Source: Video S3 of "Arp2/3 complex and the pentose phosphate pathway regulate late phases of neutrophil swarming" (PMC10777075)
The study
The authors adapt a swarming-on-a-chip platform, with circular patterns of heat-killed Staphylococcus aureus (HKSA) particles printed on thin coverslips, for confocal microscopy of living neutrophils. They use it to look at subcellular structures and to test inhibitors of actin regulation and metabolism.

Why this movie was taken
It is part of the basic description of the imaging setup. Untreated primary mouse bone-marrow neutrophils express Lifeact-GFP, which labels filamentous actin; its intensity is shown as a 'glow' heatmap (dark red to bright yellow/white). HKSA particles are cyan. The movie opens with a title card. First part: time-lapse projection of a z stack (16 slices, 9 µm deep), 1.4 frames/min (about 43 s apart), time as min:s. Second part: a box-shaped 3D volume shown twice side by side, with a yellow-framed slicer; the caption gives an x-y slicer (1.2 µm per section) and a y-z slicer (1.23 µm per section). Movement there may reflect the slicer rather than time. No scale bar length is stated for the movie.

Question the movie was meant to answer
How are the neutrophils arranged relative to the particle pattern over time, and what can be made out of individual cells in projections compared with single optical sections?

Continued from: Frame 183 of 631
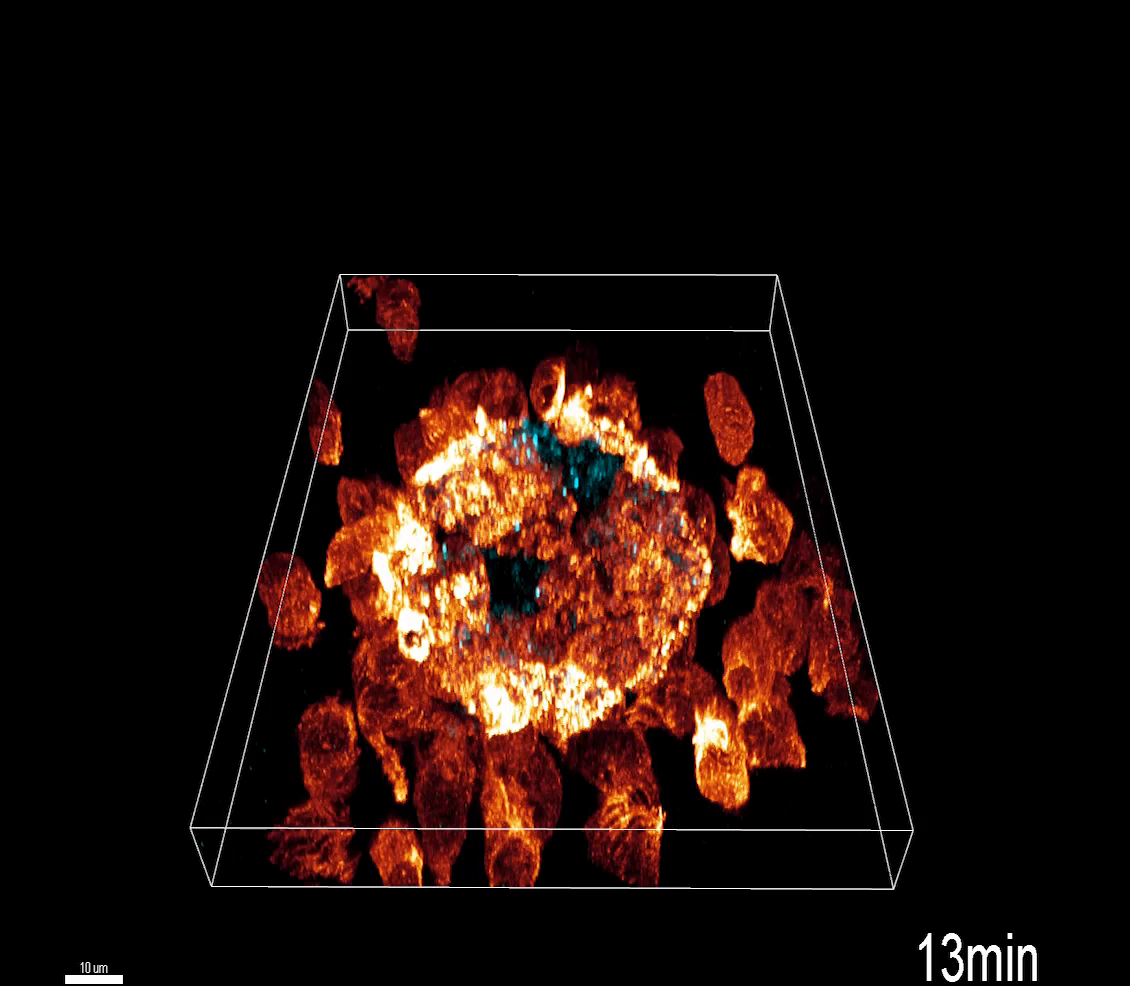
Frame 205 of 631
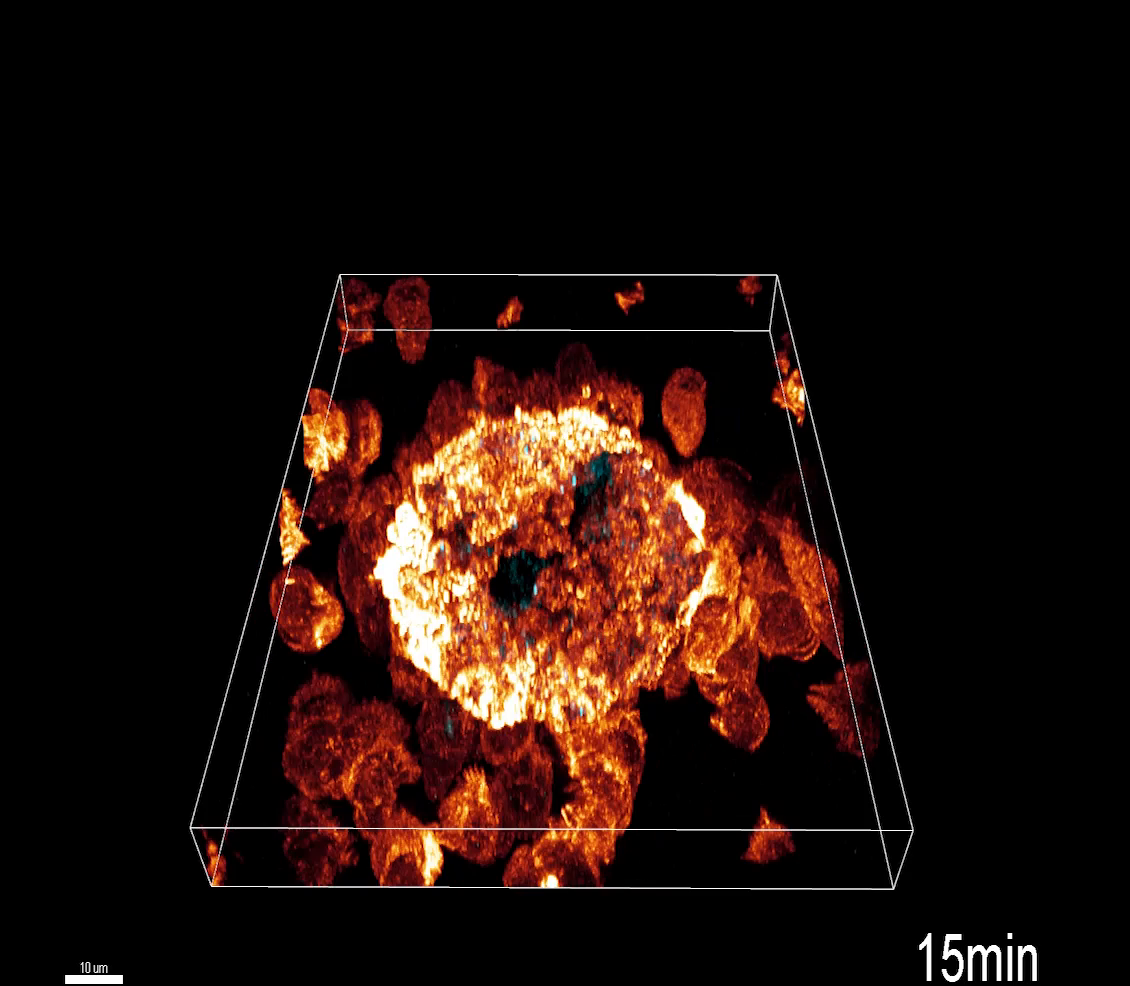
The swarm finishes enclosing its target, and later neutrophils start building up outside it. By 15 min the far-side edge is continuous and the exposed crescent has shrunk to a small patch, while the central gap only narrows. The cells queued on the outer flank cover the last stretch within about a minute, and F-actin intensifies where they meet the disc edge. This repeats the response on the opposite flank, so contact with particles or with cells already there probably triggers actin assembly.

Cells one row back stay dimmer, and ragged cells still enter at the volume's edges, so the attractant probably reaches beyond the cells in contact. One smooth oval cell nearby stays unpolarised.

The small F-actin ring loses its dark centre within about two minutes, and a second ring on the near side forms and largely fills in. Closing phagocytic cups would do this, but membrane folds or shifting overlap could too; no particle is seen entering.

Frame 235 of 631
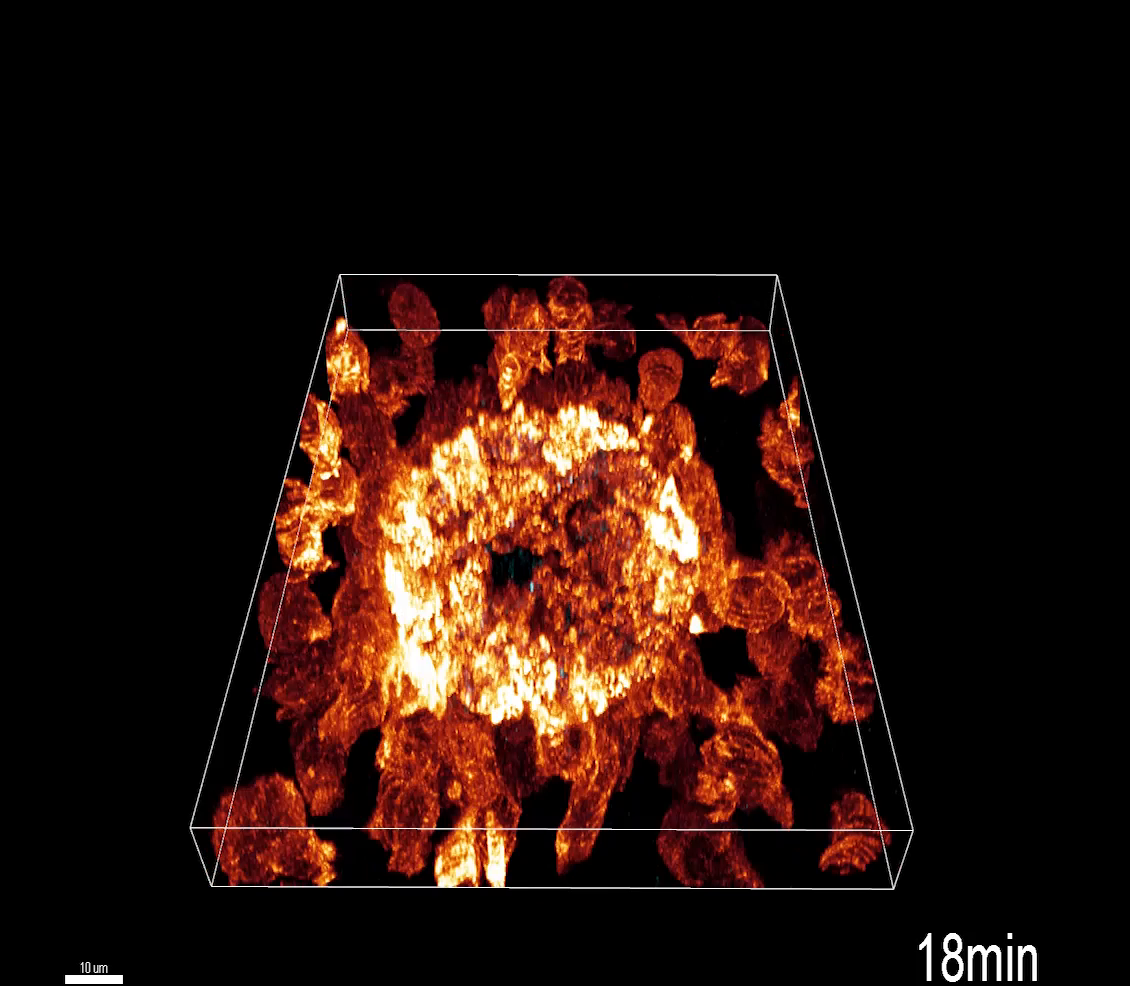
The swarm now recruits from all around the disc and builds a second tier, while cells on the target hold their ground. Neutrophils enter even along the sparsely populated far side, as a still-spreading attractant would predict, though this doesn't show whether LTB4 or a later chemokine dominates.

On the near side, arriving cells stretch into columns pointing at the disc. One leads with an F-actin-rich front and spans most of the gap to the collar within about two minutes, and a ragged cell on one side elongates into a long spindle aimed at the rim. These support actin-driven fronts pushing inward.

At the collar, one near-side contact flares and then weakens, while the flank bands persist, so actin assembly there is probably renewed by new arrivals or sustained by engagement. The far patch of exposed bacteria is almost covered, but the central gap remains, so crowding outside doesn't quickly force cells inward. The smooth oval cell still lags.

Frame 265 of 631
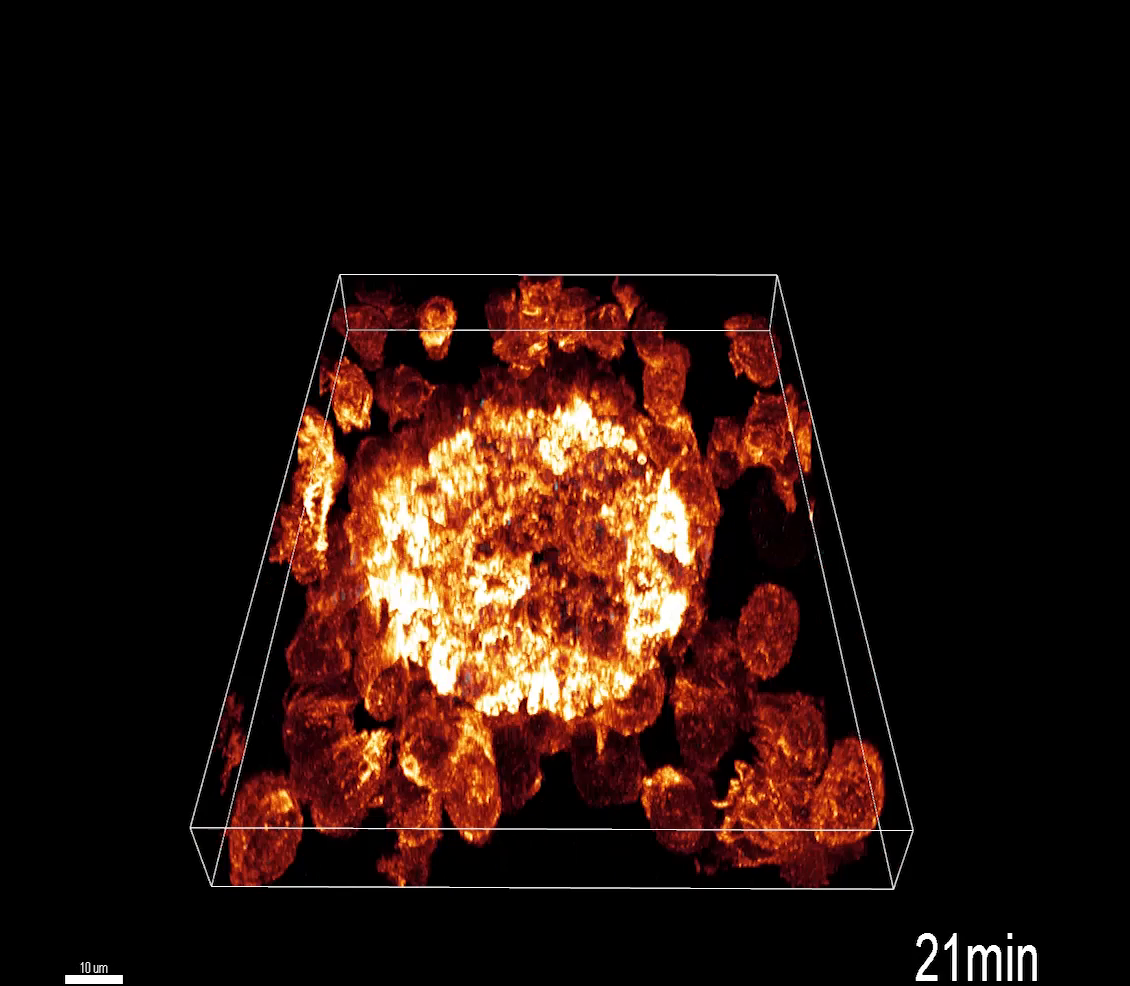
The cells on the target now cover the last central gap, and the newly covered spot builds strong F-actin. The gap shrinks slowly until 20 min, is essentially closed by 21 min, and a bright patch then appears there within about a minute. That order fits spreading first, then adhesive or phagocytic actin assembly on fresh particles, though overlap may add brightness. It also qualifies my previous note: the centre did fill, only slowly. A second contact patch on one flank brightens by 19 min and persists beside the older one, so some engagement sites keep their actin for minutes.

Outside, the near-side columns give way to rounder, packed cells. One cell at the rim flares into a bright outward projection at 20 min that is gone a minute later, probably a rear being pulled in. An oval neighbour holds its position from 20 min without an obvious front. Crowding, a shallower gradient or receptor desensitisation could explain such stalling, but ruffled cells still reach the outskirts, so recruitment has not ended.

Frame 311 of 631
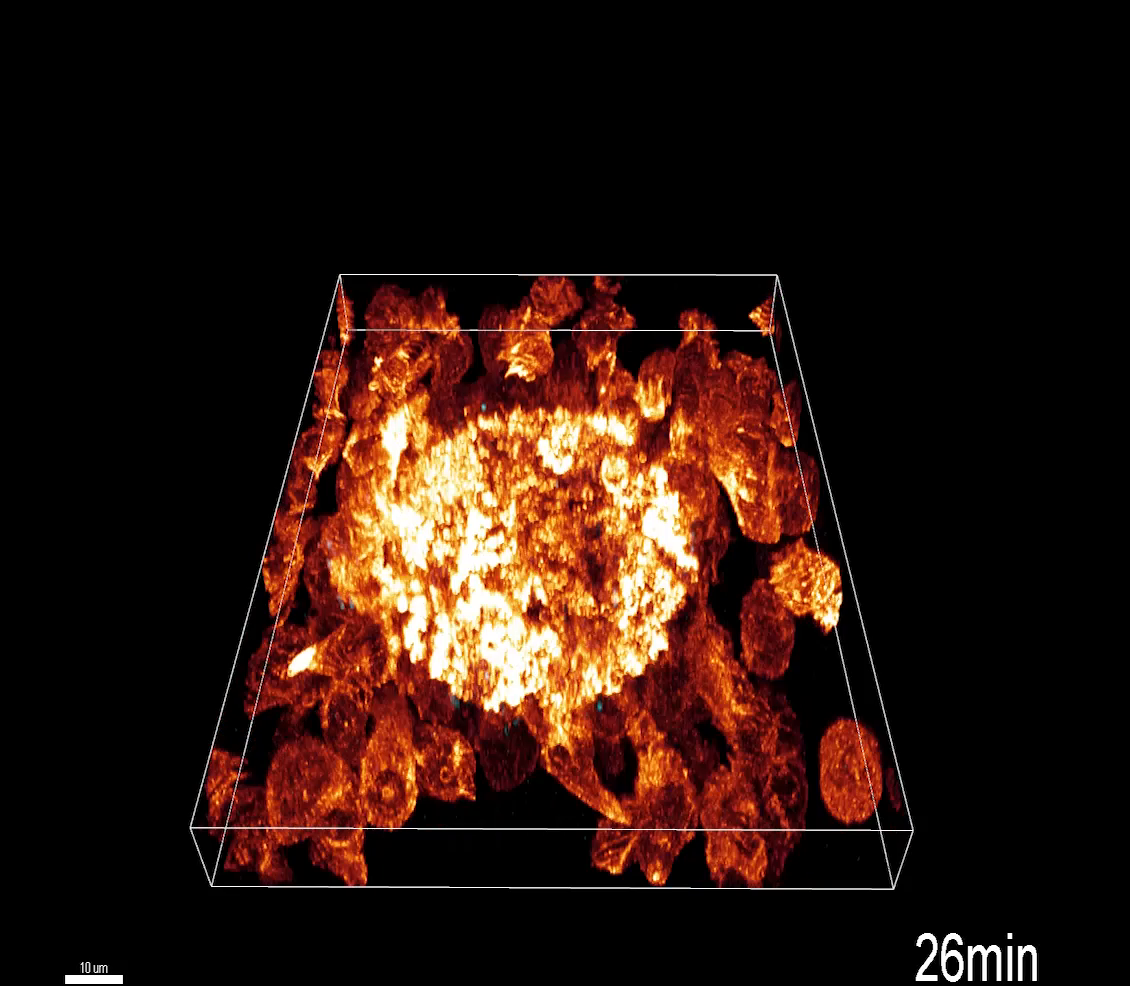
The swarm is now strengthening its grip on the target while recruits keep arriving in pulses. Strong F-actin, earlier mostly a rim band with patches, spreads inward from the near side and one flank by 25-26 min, leaving a dimmer zone off-centre. Cells over the particles probably are assembling adhesive or phagocytic actin at more sites, although stacked cells would also add signal. The older flank patch stays bright throughout, so engagement there is sustained.

Outside, neutrophils form a head-to-tail stream toward the rim at 23 min, separate into rounder cells by 24 min, and form streams again by 26 min, when one cell reaches the cluster with a tapered tail behind. This weakens my suggestion that outer cells were stalling: guidance still works, perhaps through renewed LTB4 release or cells following one another. A ruffled, F-actin-rich cell also enters on the flank and reaches a smooth oval neighbour that has stayed unpolarised for five minutes. Adjacent cells thus respond differently, probably reflecting priming or viability rather than attractant supply alone.

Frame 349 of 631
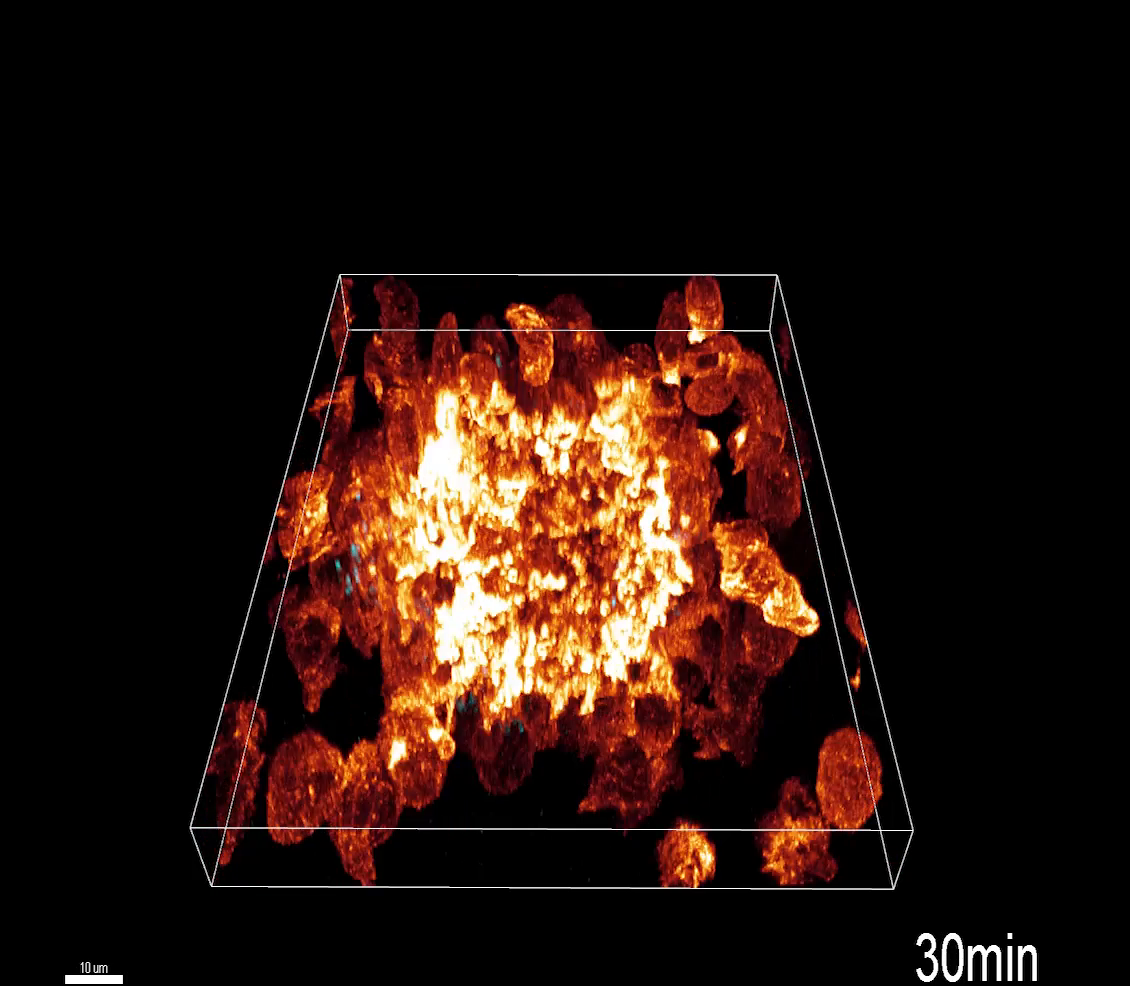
The swarm shifts from strengthening its grip to remodelling it, and particles start to turn up outside the printed disc. F-actin over the target is strongest at about 27 min, then breaks into patches separated by darker spaces, and its flank opposite the ruffled cell recedes while dim cell bodies remain outside. A few micrometres beyond the disc's original edge on that flank, a small clump of particle signal appears within the outline of one dim neutrophil from 27 min. Few bacteria lay there at the start, so cells have probably picked particles up and moved or lifted them, though the projection cannot show whether they are inside. Local actin disassembly after cup closure or reorganised adhesions could explain the fragmentation; persistent bright patches argue against uniform bleaching.

On the near side, the tapered cells and stream merge into the dim margin by 28–29 min, leaving a largely empty gap that only a few ragged newcomers enter. Recruits are probably being absorbed faster than they are replaced here.

The ruffled cell concentrates spiky F-actin toward the cluster from 27 min, then elongates and reaches its margin by 30 min with a rounded, bright tail behind, as front protrusion followed by rear contraction would produce. The near-corner oval cell remains unpolarised, so responsiveness still differs between cells.

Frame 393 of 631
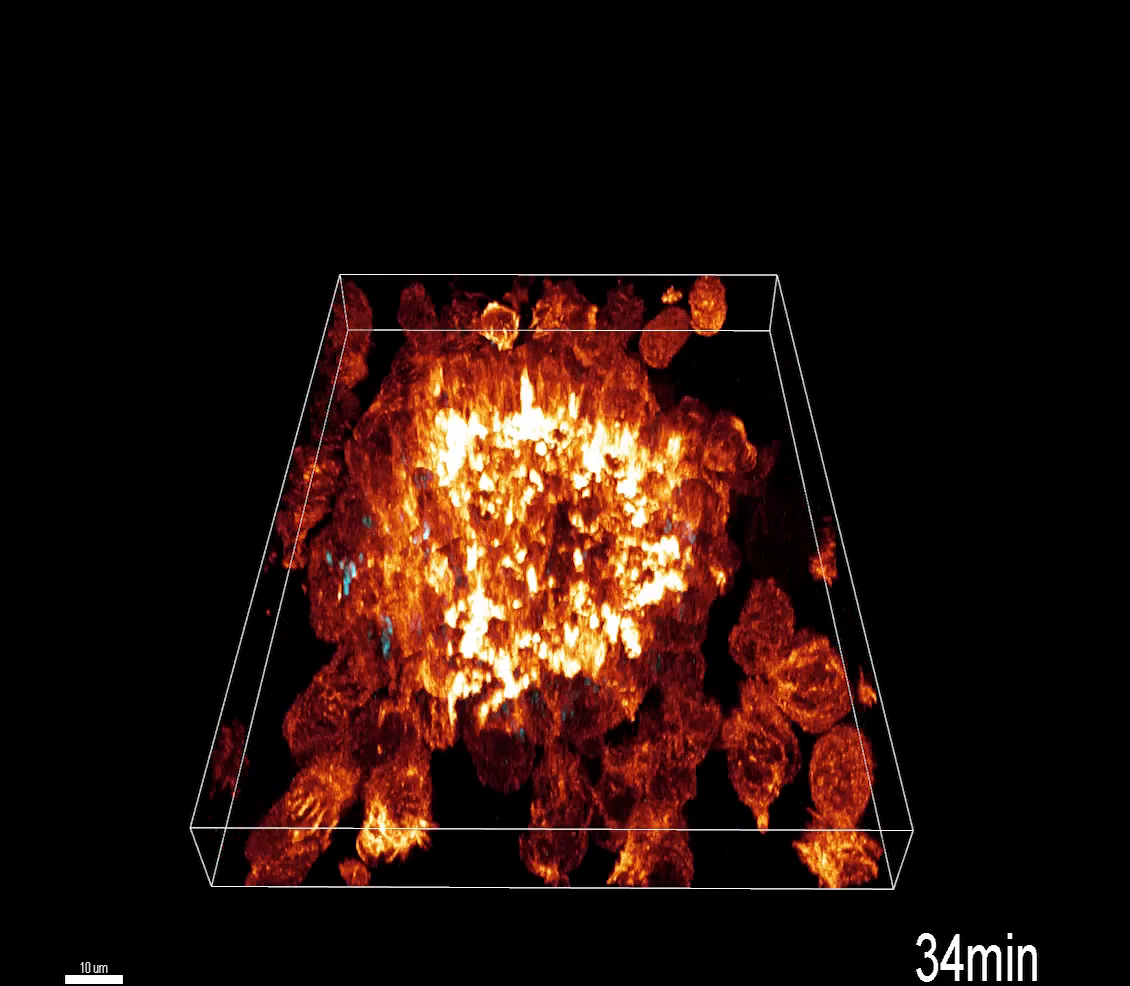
The swarm keeps recruiting while the neutrophils on the target lose and rebuild their actin. The near-side gap refills by 34 min with cells entering at the edge, several reaching the cluster margin, so the shortage of replacements I described was a brief lull. One newcomer keeps a thin tail pointing away from the target, as a retracting rear would, and others carry ridged F-actin, probably membrane folds or ruffles. Renewed attractant release or simply uneven cell supply could produce these pulses. The near-corner oval cell still does not polarise.

Over the bacteria, F-actin does not simply run down: it thins until about 32 min, becomes dense again by 33 min, then splits into smaller bright spots by 34 min while the near-side corner recedes and dim cell bodies remain beyond it. The oval cell does not brighten and dim in step, so the swing is probably local, perhaps new phagocytic cups or adhesions forming as others dissolve. On the opposite flank, moderate F-actin spreads outward. The particle clump there enlarges yet stays within the same dim cell outline, and a second clump gathers nearer the disc, as neutrophils holding particles would produce. The ruffled cell loses its distinct bright outline within about a frame; whether it joined the cluster is unclear.

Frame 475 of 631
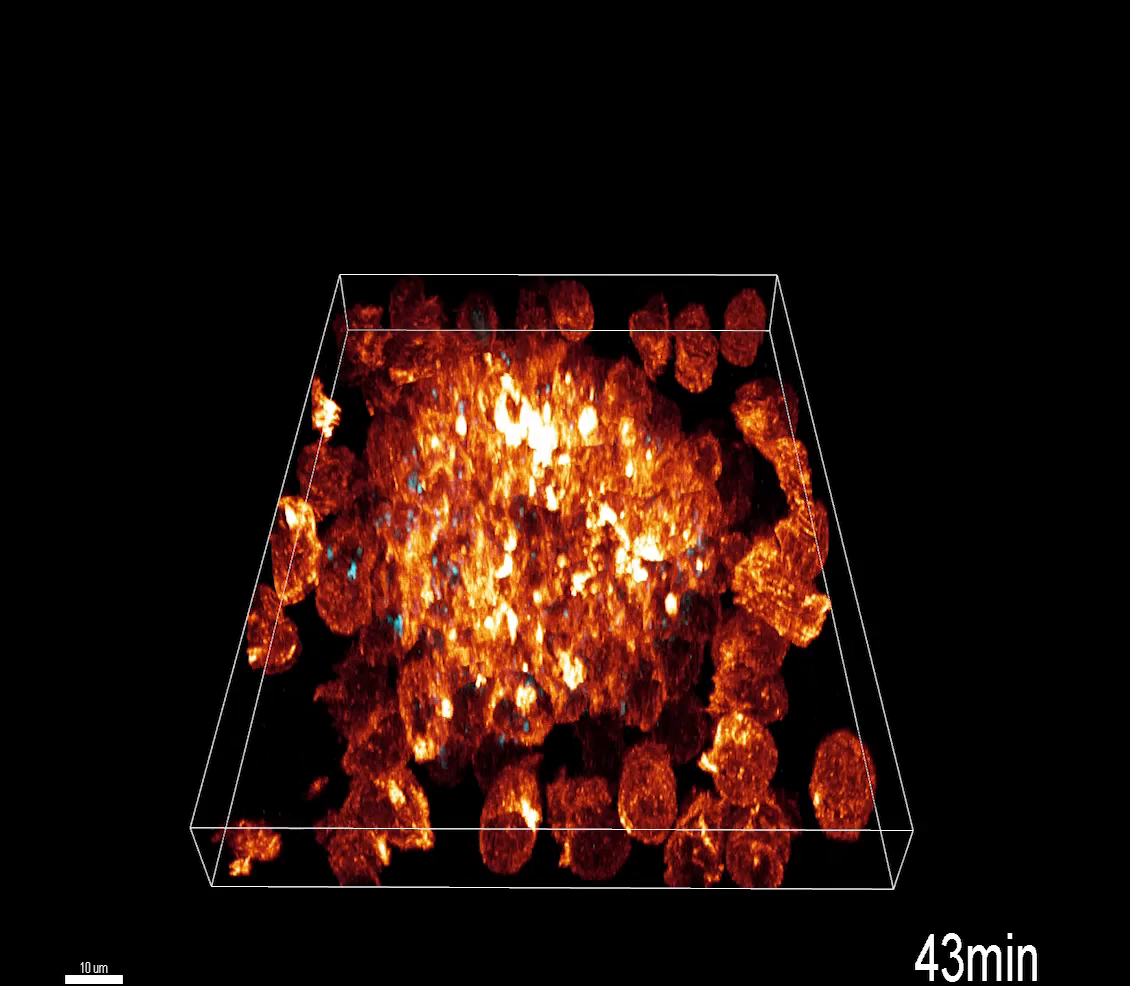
The swarm moves from intense actin assembly on the target toward a quieter, engaged state. F-actin recovers from its dip and stays dense until about 37 min, then declines over the next 6 min to scattered foci in a moderate meshwork, the brightest areas shrinking from about a third of the disc to a tenth, with a far-side patch among the strongest remnants. Completed phagocytic cups shedding their actin, or relaxing adhesions, would do this. The unpolarised oval cell dims only slightly over the same time, so bleaching alone is unlikely, though it may contribute.

The flank clump keeps its pattern inside one cell outline, beyond the printed disc, until about 41 min, then thins. By 43 min specks also lie within other near-margin cells and one far-side cell outside the cluster. In another recording from this study, neutrophils take up such particles and carry them away, so the same is probably happening here, but depth overlap still prevents proof for these cells.

Outside, cells still polarise: one shows a bright outer end at 38 min, and long cells line the flank at 40 min. By 43 min many near-side neighbours are rounder and queue off the margin, so directed recruitment may be easing there, perhaps through a weaker gradient, desensitisation or crowding.

